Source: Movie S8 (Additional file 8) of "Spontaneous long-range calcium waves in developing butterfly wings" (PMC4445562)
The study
The authors expose the hindwing of living blue pansy butterfly pupae (Junonia orithya) soon after pupation, load it with a calcium indicator dye, film it by confocal microscopy, and test how physical damage and injected chemicals affect its calcium signals.

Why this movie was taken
It belongs to the chemical injection experiments. Thapsigargin, an inhibitor of the calcium pump of the endoplasmic reticulum, was injected into the abdomen (2 µl; 10 mM in DMSO for imaging). The view is the basal region of the hindwing, around the prospective discal spot. The dye is Fluo-4 AM or Fluo-8 AM (which one is not stated), brighter when intracellular calcium rises. Intensity is shown in pseudocolour (scale at right, dark blue at the bottom to red at the top); dye loading can be uneven and the dye may bleach. Single panel; printed clock from 0:00:00 to about 1:00:34, 325 frames, about 11 s apart on average. Recording was begun before injection in this experiment, but the injection time on this clock is not stated. Scale bar 300 µm.

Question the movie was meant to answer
Does the calcium signal in the wing tissue change after thapsigargin injection, and if so how, when and where?

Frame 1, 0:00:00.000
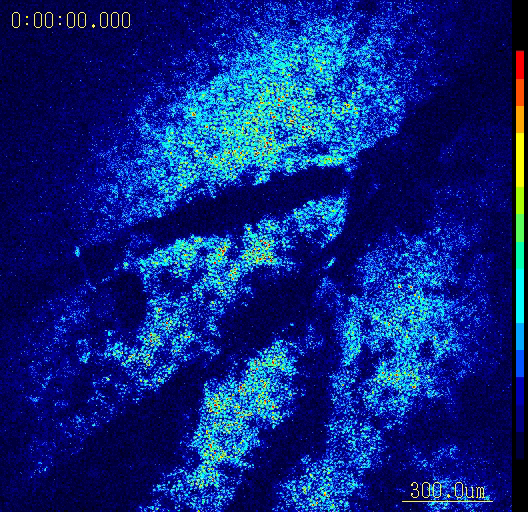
The pupal hindwing is a living epithelial sheet, still soft and scale-less soon after pupation, whose cells will later make the scales and colour pattern. Vein spaces carrying haemolymph and tracheae divide it into compartments. The dark, branching bands here probably follow these spaces, where the epithelium is out of focus or poorly loaded, while the cell fields between them carry the Fluo signal.

Animal cells generally keep cytosolic calcium low by pumping it out across the plasma membrane and into the endoplasmic reticulum through SERCA. Stores release it through IP3 or ryanodine receptors, and in many epithelia gap junctions help pass the signal between neighbours. Thapsigargin blocks SERCA, so stores should leak without refilling: cytosolic calcium could rise, store-operated entry could sustain it, and store-dependent waves could later fail. Injected into the abdomen, the drug must reach the wing through the haemolymph, so a delay is likely.

At the start, the intervein cells give a low to moderate signal, with fine bright grains scattered through each field and no coherent wave front. That fits a baseline before injection, but one frame cannot show whether cells are quiet or oscillating, and the patchiness may reflect uneven dye loading or focus as much as calcium.

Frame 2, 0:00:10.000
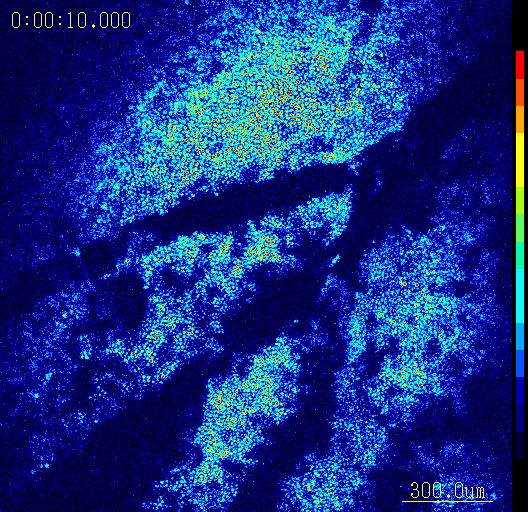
The wing sheet seems to have moved slightly, and the large intervein field now reads brighter and wider, but this is not yet good evidence of a calcium response. Cells along that field's outer margin, barely detectable ten seconds ago, now give a low to moderate signal, and more bright grains appear inside it. The smaller fields between the veins change much less, though dim cells at some of their edges also become easier to see.

Several fields have shifted by roughly 10–20 µm while one bright spot near the vein stays almost in place, so the tissue has probably stretched or tilted. Pupal body movements or haemolymph pressure could do this, bringing more of a curved epithelium into the focal plane. A real rise in cytosolic calcium remains possible in the large field, but no front crosses it. With the injection time unknown, thapsigargin cannot be credited; a sustained rise without further movement would be stronger evidence.

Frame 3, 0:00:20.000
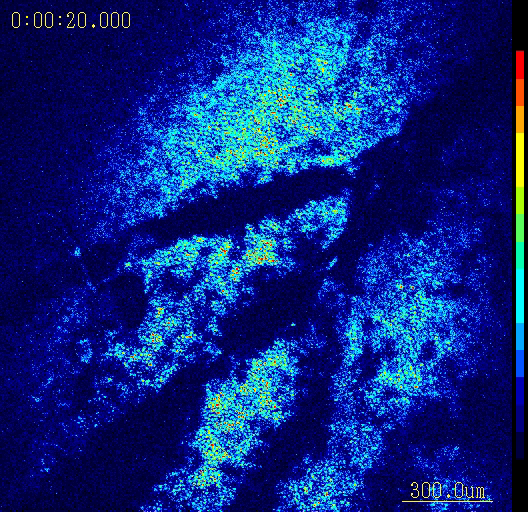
The wing has not kept the apparent rise of ten seconds ago. Cells along the outer margin of the large intervein field fall back towards the background, and bright grains become sparser inside it. That argues against the early phase of a SERCA block, in which leaking, unrefilled stores would be expected to give a more lasting rise.

Cells at the outer edges of the field across the vein and of the faint fields opposite it also dim, while the compact central fields hold their signal. Much of the tissue again shifts by roughly 10 µm, yet the bright spot beside the vein stays put. Tilting or flexing of a curved epithelium, probably driven by pupal movement or haemolymph pressure, explains this best, since margins would leave the focal plane first. A brief calcium transient cleared by working pumps could also fade in ten seconds, but I see no front retreating or travelling between cells.

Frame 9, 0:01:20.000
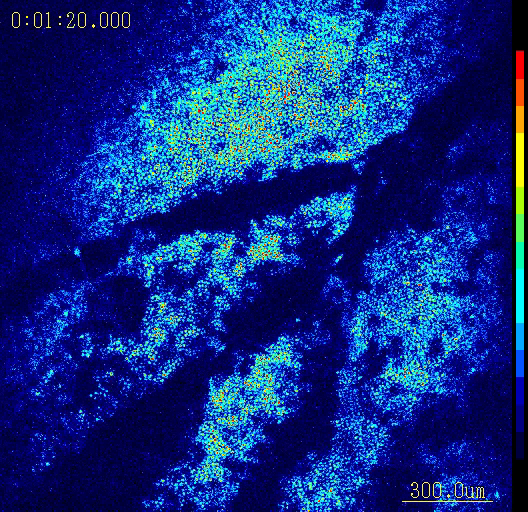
The wing epithelium stays near its baseline for most of this minute, then abruptly enters the same state seen at ten seconds. Between 0:20 and 1:10 the intervein cells hold a similar patchy signal with no travelling front. At 1:00 their grains smear into short parallel streaks, so the tissue was probably moving while it was scanned.

By 1:20, within one frame interval, cells along the outer margin of the large field and in the faint field across the vein become visible again. Grains also look crisper, while the central fields shift by roughly 15–20 µm and gain little signal. The spot beside the vein again barely moves.

This return of brightening with displacement strengthens the case for intermittent flexing, probably from abdominal movement, heartbeat or haemolymph pressure, bringing more cells into focus. A calcium rise triggered by stretch could contribute, but the data cannot separate it. Nothing yet resembles the lasting, tissue-wide rise expected if thapsigargin were emptying stores.

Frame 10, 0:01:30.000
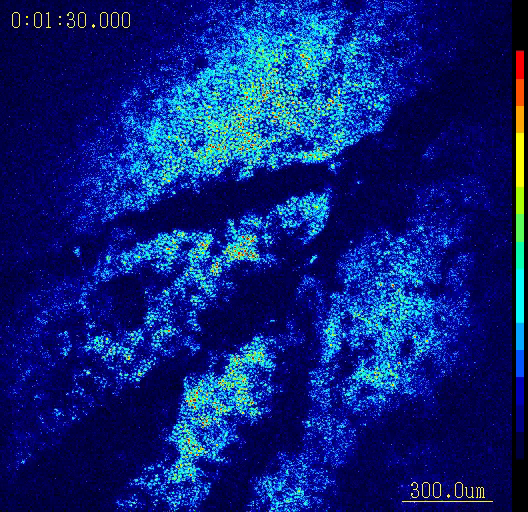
The wing epithelium slides almost as a unit within ten seconds, without a clear calcium response. All the intervein fields travel roughly 70–95 µm in the same direction, along the broad vein space, several times farther than before. Each keeps its outline and internal pattern of grains, so the same cells have been carried along. The slightly greater shift in the fields farthest across the vein suggests some rotation or stretch.

The bright spot beside the vein and a round dark patch nearby stay fixed while tissue passes them. They are probably not part of the epithelium, so the spot's stillness was poor evidence for my earlier stretching or tilting interpretation.

Compact central fields largely keep their signal while peripheral cells dim, more consistent with a focus change than with store release. Pupal body movement or handling for the injection could have caused the slide; the frames cannot distinguish them or establish that thapsigargin has been delivered.

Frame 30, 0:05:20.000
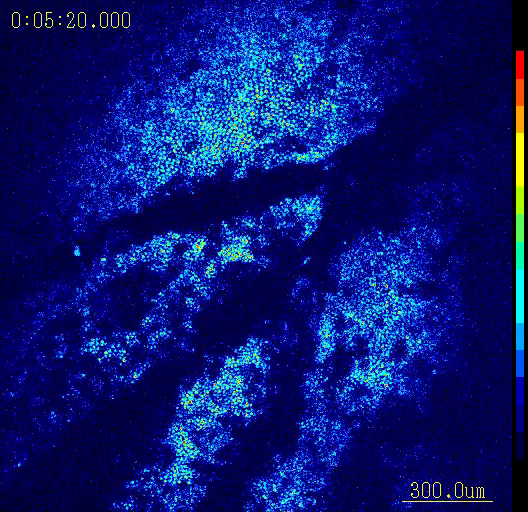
The wing epithelium settles after its slide and shows no calcium rise in the next four minutes. Instead, its signal declines slowly. Cells in the large field, the compact central fields and the field across the vein all dim, with many of the strongest grains falling to moderate levels, while each field keeps its outline and internal pattern. The tissue creeps about 15–25 µm farther in the direction of the slide, mostly early on, so it relaxes into a new position and does not spring back.

No front sweeps between cells, and no group loses signal clearly ahead of the others. Such a broad, gradual loss fits dye bleaching or leakage, perhaps with slight defocus; a real fall in resting calcium is possible but cannot be separated from these. Early SERCA block should push cytosolic calcium the other way, so thapsigargin has either not been injected, not reached these cells, or not yet raised calcium enough to outweigh the loss. Any later rise must be judged against this falling baseline.

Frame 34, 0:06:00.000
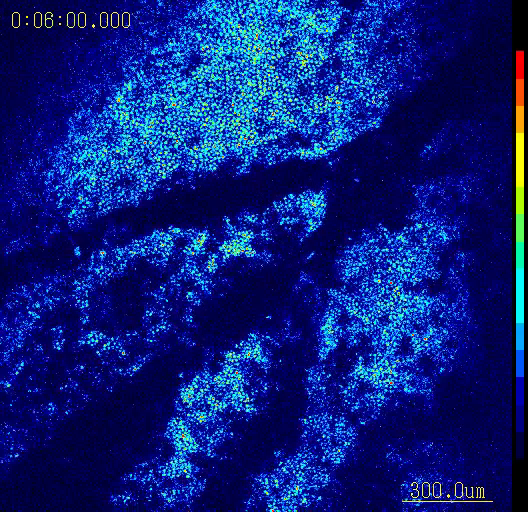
The wing epithelium sits almost unchanged until 5:50, then within one frame interval the peripheral cells of nearly every field become brighter together. Along the outer margin of the large field, cells that were a faint haze now resolve as crisp individual grains. The field across the vein and the faint fields farther out also widen, while the compact central fields hold level or dim slightly. The tissue shifts by roughly 15–25 µm at the same moment, and no front passes between cells.

Sharper grains, displacement and unresponsive central cells again favour flexing that flattens the sheet into focus, probably from body movement or handling for injection. A synchronous calcium rise, by stretch or early SERCA block, cannot be excluded, but a drug arriving by haemolymph should not spare the central cells so neatly. Only the large field's margin recovers; its dense middle stays as dim as before. Defocus therefore explains the margin, while the middle's earlier decline still needs dye loss or a fall in calcium. Persistence without further movement would be the telling test.

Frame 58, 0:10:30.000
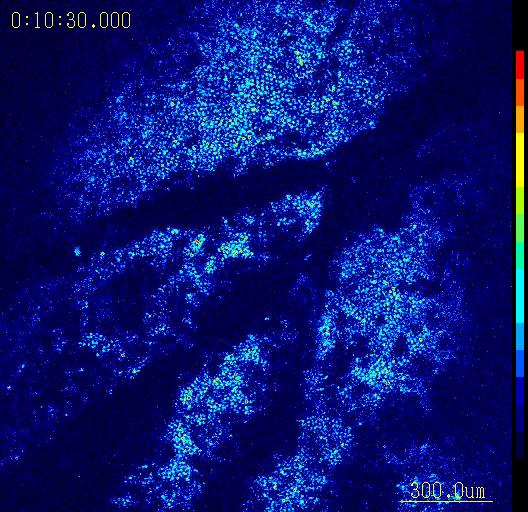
The wing epithelium does not sustain the brightening seen at 6:00: most of it is gone by 6:10, so the persistence test fails. With the sheet now almost still, a different kind of change appears. The cells of the compact central field brighten weakly, by roughly a tenth or less of their displayed signal, first at the end nearer the vein junction at about 7:20 and then at the other end by about 8:10, and dim again. A second pulse lights the part of the narrow field that faces the central field across the vein, at about 9:40–10:00.

These pulses come without tissue movement, stay within particular fields and pass along them, so focus and bleaching explain them poorly. They look like small spontaneous calcium waves. Wing epithelia of this species are known to generate slow waves (PMC11856899), and in Drosophila wing discs such waves need IP3 receptors, SERCA and gap junctions (PMC4980486). Working stores would permit them.

The large field's margin stays dim after 6:10 and fades slightly, as flexing would leave it. Nothing yet indicates that SERCA block is raising cytosolic calcium, though the drug may not have been given or may not have reached these cells.

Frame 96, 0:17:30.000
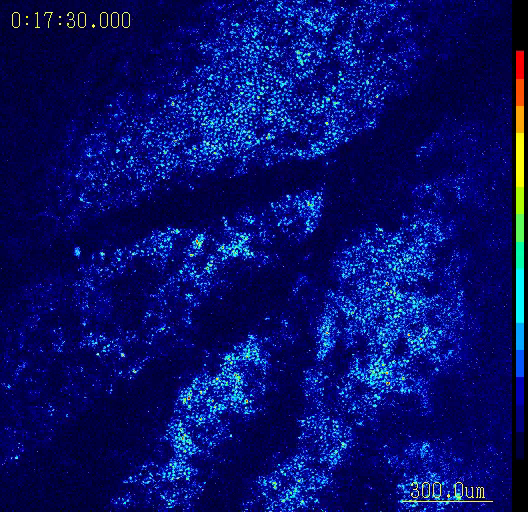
The wing epithelium is mechanically quiet for these seven minutes, and small calcium waves recur in it. The compact central field brightens and fades again at about 11:40 and 16:30, nearly five minutes apart. Each time, cells of the narrow field facing it across the vein brighten one to two minutes earlier, then the pulse runs along the central field from the end nearer the vein junction. Each pulse is weak, about a tenth of the field's signal. The regular return suggests stores that release, refill through SERCA and release again, though the movie does not report the store itself.

The cells of the large intervein field meanwhile lose signal slowly. Their grains become sparser and dimmer, with no front or sudden step. Beyond the veins, the field opposite holds its level better, and cells at its outer edge and in the faint patch farther out become slightly easier to see. Uniform bleaching or dye leakage should not spare one side so clearly, so a slow tilt or settling of the sheet through the focal plane probably adds to dye loss.

No sustained rise points to emptying stores. Continuing waves suggest that SERCA still works in these cells, so the drug is probably absent or not yet effective here.

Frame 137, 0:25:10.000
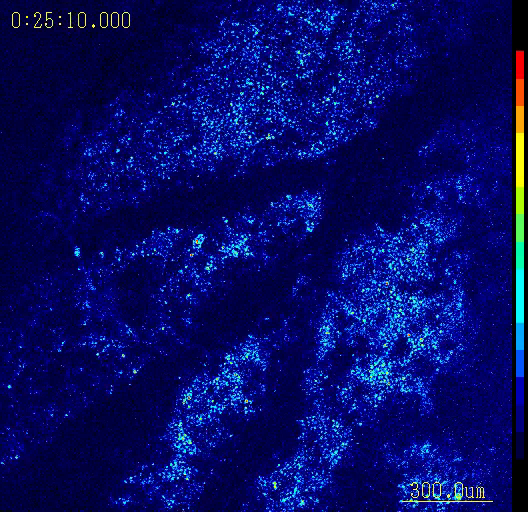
The central field produces another small calcium wave, at about 21:30, five minutes after the last. This one starts at the opposite end and runs toward the vein junction, and a patch of the narrow field follows instead of leading. A change of direction suggests that different cells can start the wave, as expected of spontaneous activity, and the pulse is somewhat weaker than those before it.

The large intervein field keeps losing signal over nearly eight more minutes, without a pause, step or travelling front. Its middle, dense with bright grains at 17:30, is now sparse. The narrow field just across the vein thins more mildly, and the central field dims between its pulses. The field farthest across the veins largely holds, with cells on its outer edge slightly easier to see.

The tissue does not shift sideways, so the flexing seen earlier is not driving this. The graded loss still fits a slow tilt or settling through the focal plane, added to bleaching or dye leakage; a regional fall in resting calcium remains possible. The sustained rise expected early in SERCA block is still absent. Without the injection time, that cannot be read as resistance to thapsigargin.

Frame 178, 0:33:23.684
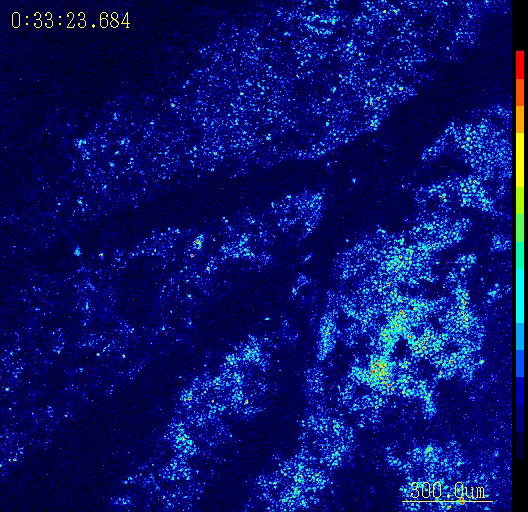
The cells of the field farthest across the veins reverse the long decline and now carry a rising calcium signal, the best candidate response so far. Before it, the central field gives one more small wave, at about 25:20–26:30, while the large field goes on fading.

Recording then breaks: the clock jumps from 28:30 to 29:24, about 45 s more than usual. Across the break the far field is displaced by several micrometres and its outer cells, with small fields beyond, become sharp and brighter in one step, while its middle and lower cells do not change. Most of that step is therefore probably a change of focus or tilt, although one tight cluster in the upper far field may have had a real calcium rise.

The clearer rise comes later. From about 30:40, over fixed tissue, cells in the lower and middle far field brighten gradually, then steeply after about 32:30, while the upper cluster weakens and holds. Opposite changes in neighbouring fixed cells are hard to explain by focus.

The break may mark the injection, but nothing shows it. SERCA block with store leak fits a rise beginning a minute or more later and still growing, but so would injection pressure, DMSO or spontaneous activity.

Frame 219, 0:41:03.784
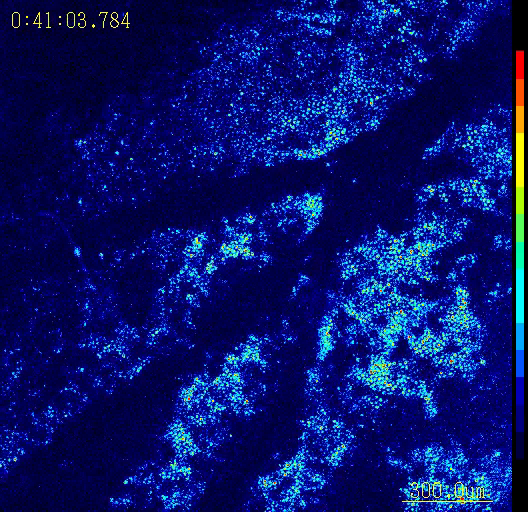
The calcium rise now spreads from the far field across the veins and lasts, as expected if SERCA block lets stores leak without refilling. Cells in the lower far field reach half their rise at about 32:55, the compact central field at 34:00–34:40, and the vein-side tip of the narrow field at 34:30. The large field's margin facing that tip follows at about 35:30. Up to here the front covers some 400–600 µm at roughly 5–6 µm/s or faster.

It then slows. Beyond the middle of the narrow field and inside the large field's margin it creeps at about 0.5–1 µm/s, and the two fronts advance abreast on either side of the vein between them. Early responders dim somewhat but remain raised for minutes, unlike the brief, weak pulses seen before the recording break. The tissue does not move, so tilt is now a minor factor.

Speed does not settle the mechanism. Gap-junctional calcium waves in Drosophila wing discs move at only about 0.8 µm/s (PMC4980486), and butterfly pupal wing waves at 1–10 µm/s (PMC11856899). Thapsigargin arriving by haemolymph and diffusing inward would slow as seen here, but local relay between cells could contribute. Without the injection time or a DMSO control here, the cause remains unproven.

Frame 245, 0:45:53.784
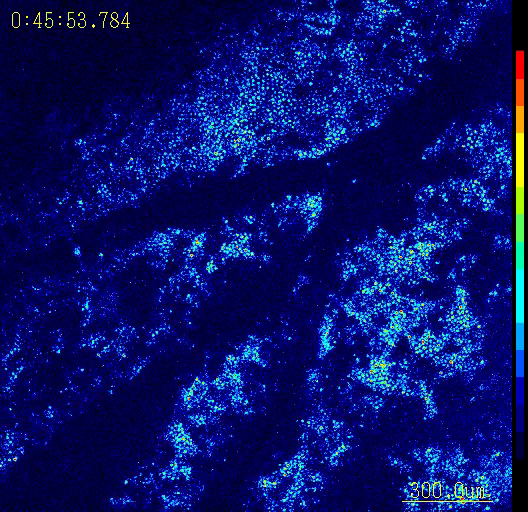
The calcium rise keeps recruiting new cells in the large intervein field, but it does not come only from the vein-side margin that responded first. Cells along the field's outer rim, away from the vein, reach half their rise at about 40–42 min, those deep in the middle and at the dim end at about 42–44 min, and the strip beside the vein last, at about 44:30–45:45. The rise thus closes in on that strip, at about 1 µm/s from the outer rim and about 0.5 µm/s from the margin, over fixed tissue. The first responders at the margin fall back meanwhile. In the narrow field, cells farther along also gain signal, while the far and compact fields stay raised but dim slightly.

This weakens my picture of thapsigargin diffusing inward from the neighbouring vein, since cells beside that vein respond last. A second route of delivery, through haemolymph beneath the sheet or around its outer edge, could explain the outer start, as could cell-to-cell relay through stores sensitised by SERCA block. The partial decline behind the front fits emptied stores, with plasma-membrane pumps clearing calcium while entry keeps some elevation, though bleaching may add to it.

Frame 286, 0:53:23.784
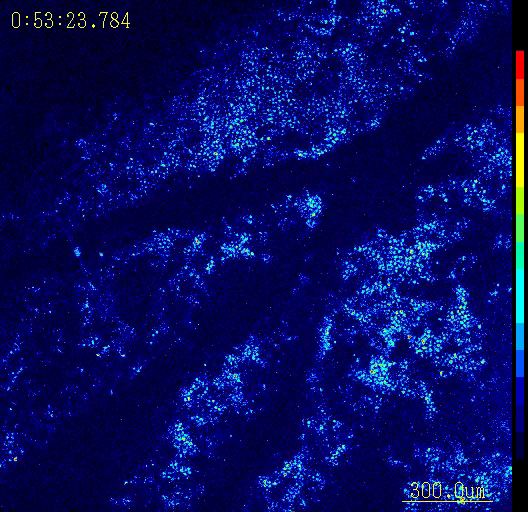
The wing epithelium passes from recruitment into a slow, shared decline. The broad band in the large field makes no clear further advance after about 47–48 min. Cells that had lit up in its middle lose their brightest grains, and those toward its dim end thin out. The narrow field, compact central fields and far field also dim gradually over fixed tissue. The dense patches of the far field remain the brightest, but they lose a similar share of their signal, about 15–20%, to the rest.

This fits cells whose leaking stores are largely spent, with plasma-membrane pumps removing calcium faster than it enters. Bleaching and dye leakage probably contribute, since the loss is so widespread and even, and the frames cannot apportion them. Persistent bright patches may simply have started with more calcium or more dye.

No second wave follows. The small pulses that crossed the central field about every five minutes before the recording break have not returned since the rise, although pulses of that size would still show. SERCA block would predict this silence, because stores that cannot refill cannot release again. The pulses were already weakening beforehand, so the loss supports the drug's action without proving it.

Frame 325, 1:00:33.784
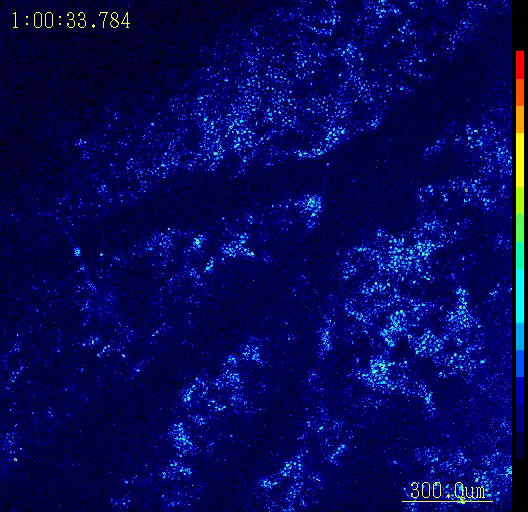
The wing epithelium ends the hour still in its slow, shared decline, with no second calcium rise and no return of the small waves. Over fixed tissue, cells in the large, narrow, central and far fields lose their brightest grains while keeping the same pattern, the dense far-field patches by about the same share as the rest. Plasma-membrane pumps clearing calcium from store-depleted cells would look like this, but so would bleaching or dye leakage.

A thin strand beside the narrow field becomes slightly clearer as cells around it fade. It may be a tracheal branch or nerve taking up dye, or simply a deeper structure unmasked; its identity is unclear.

Taken together, the movie shows weak recurring waves before the recording break, then a late, lasting calcium rise that takes about 15 min to cross the fields in view, then fading without waves. That sequence fits SERCA block reaching cells unevenly and leaving stores unable to refill. In an untreated wing filmed for as long, local waves continue to the end of the hour, so the silence here is not simply what imaging does. Without the injection time or a DMSO control here, thapsigargin remains the probable cause, not a proven one.

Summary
The pupal hindwing is a living epithelium divided by vein spaces. Its cells normally hold cytosolic calcium low, partly by pumping it into the endoplasmic reticulum. Abrupt brightenings (0:10, 1:20, 6:00) came with tissue shifts, and at 1:30 the whole sheet slid, so they probably reflect movement and focus. Once the sheet was still, weak calcium waves crossed the compact central field about every five minutes (near 7:20, 11:40, 16:30, 21:30 and 26:00), sometimes following a pulse in the narrow field. A slow decline, strongest in the large field, fits dye loss with defocus.

Recording broke between 28:30 and 29:24, with a step that was probably mostly focus. From about 30:40 cells in the far field brightened over fixed tissue. The rise crossed the central field and the narrow field's tip by about 34:40 and reached the large field's margin at about 35:30, then slowed. The large field's outer rim and middle followed at 40–44 min, and cells beside its vein last, by about 45:45. All fields afterwards faded to 1:00:33, with no second rise and no return of the waves. Stores leaking without refilling, then calcium clearance across the plasma membrane, probably explain this, with dye loss contributing.

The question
Largely yes for the change, not for its cause. The calcium signal changes in two ways: weak, recurring waves give way to a rise that lasts minutes, and after it the waves are absent. The rise starts in the far field (30:40 to 33:23), crosses the veins (34:00 to 36:00) and fills the large field (to about 45:45), before a shared decline (53:23 to 1:00:33). That fits thapsigargin reaching cells unevenly and stopping stores from refilling. In an untreated wing of the same region filmed for about as long, waves continue to the end. The break at 28:30–29:24 may mark the injection, but this is a guess. Without the injection time or a DMSO control here, the movie cannot establish that the drug caused the rise or the silence, and the waves were already weakening. The final dimming cannot be separated from bleaching or leakage.

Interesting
1. The rise ran at about 5–6 µm/s or faster at first, then at about 0.5–1 µm/s, and in the large field the cells beside the vein responded last. It could reflect cell-to-cell relay or delivery by more than one haemolymph route. Known wing epithelial waves are just as slow (PMC4980486, PMC11856899), so speed does not decide. Confidence is high for the order, low for the cause. Co-injecting a fluorescent dextran would track delivery; a gap-junction blocker would test relay.

2. The central field's waves recurred every four to five minutes, changed direction between 16:30 and 21:30, and were not seen after the rise. This would fit stores that release and refill through SERCA. Confidence is moderate to high for the waves, moderate for their loss being caused by the drug. Repeats with DMSO alone, and washout with a reversible SERCA inhibitor, would test it.

3. The sheet flexed abruptly and slid roughly 70–90 µm at 1:30, probably through body movement, haemolymph pressure or handling. Confidence is high for the movement; whether stretch raises calcium is unknown. Imaging with a calcium-insensitive reference dye in z-stacks, during controlled stretch, would separate calcium from focus.

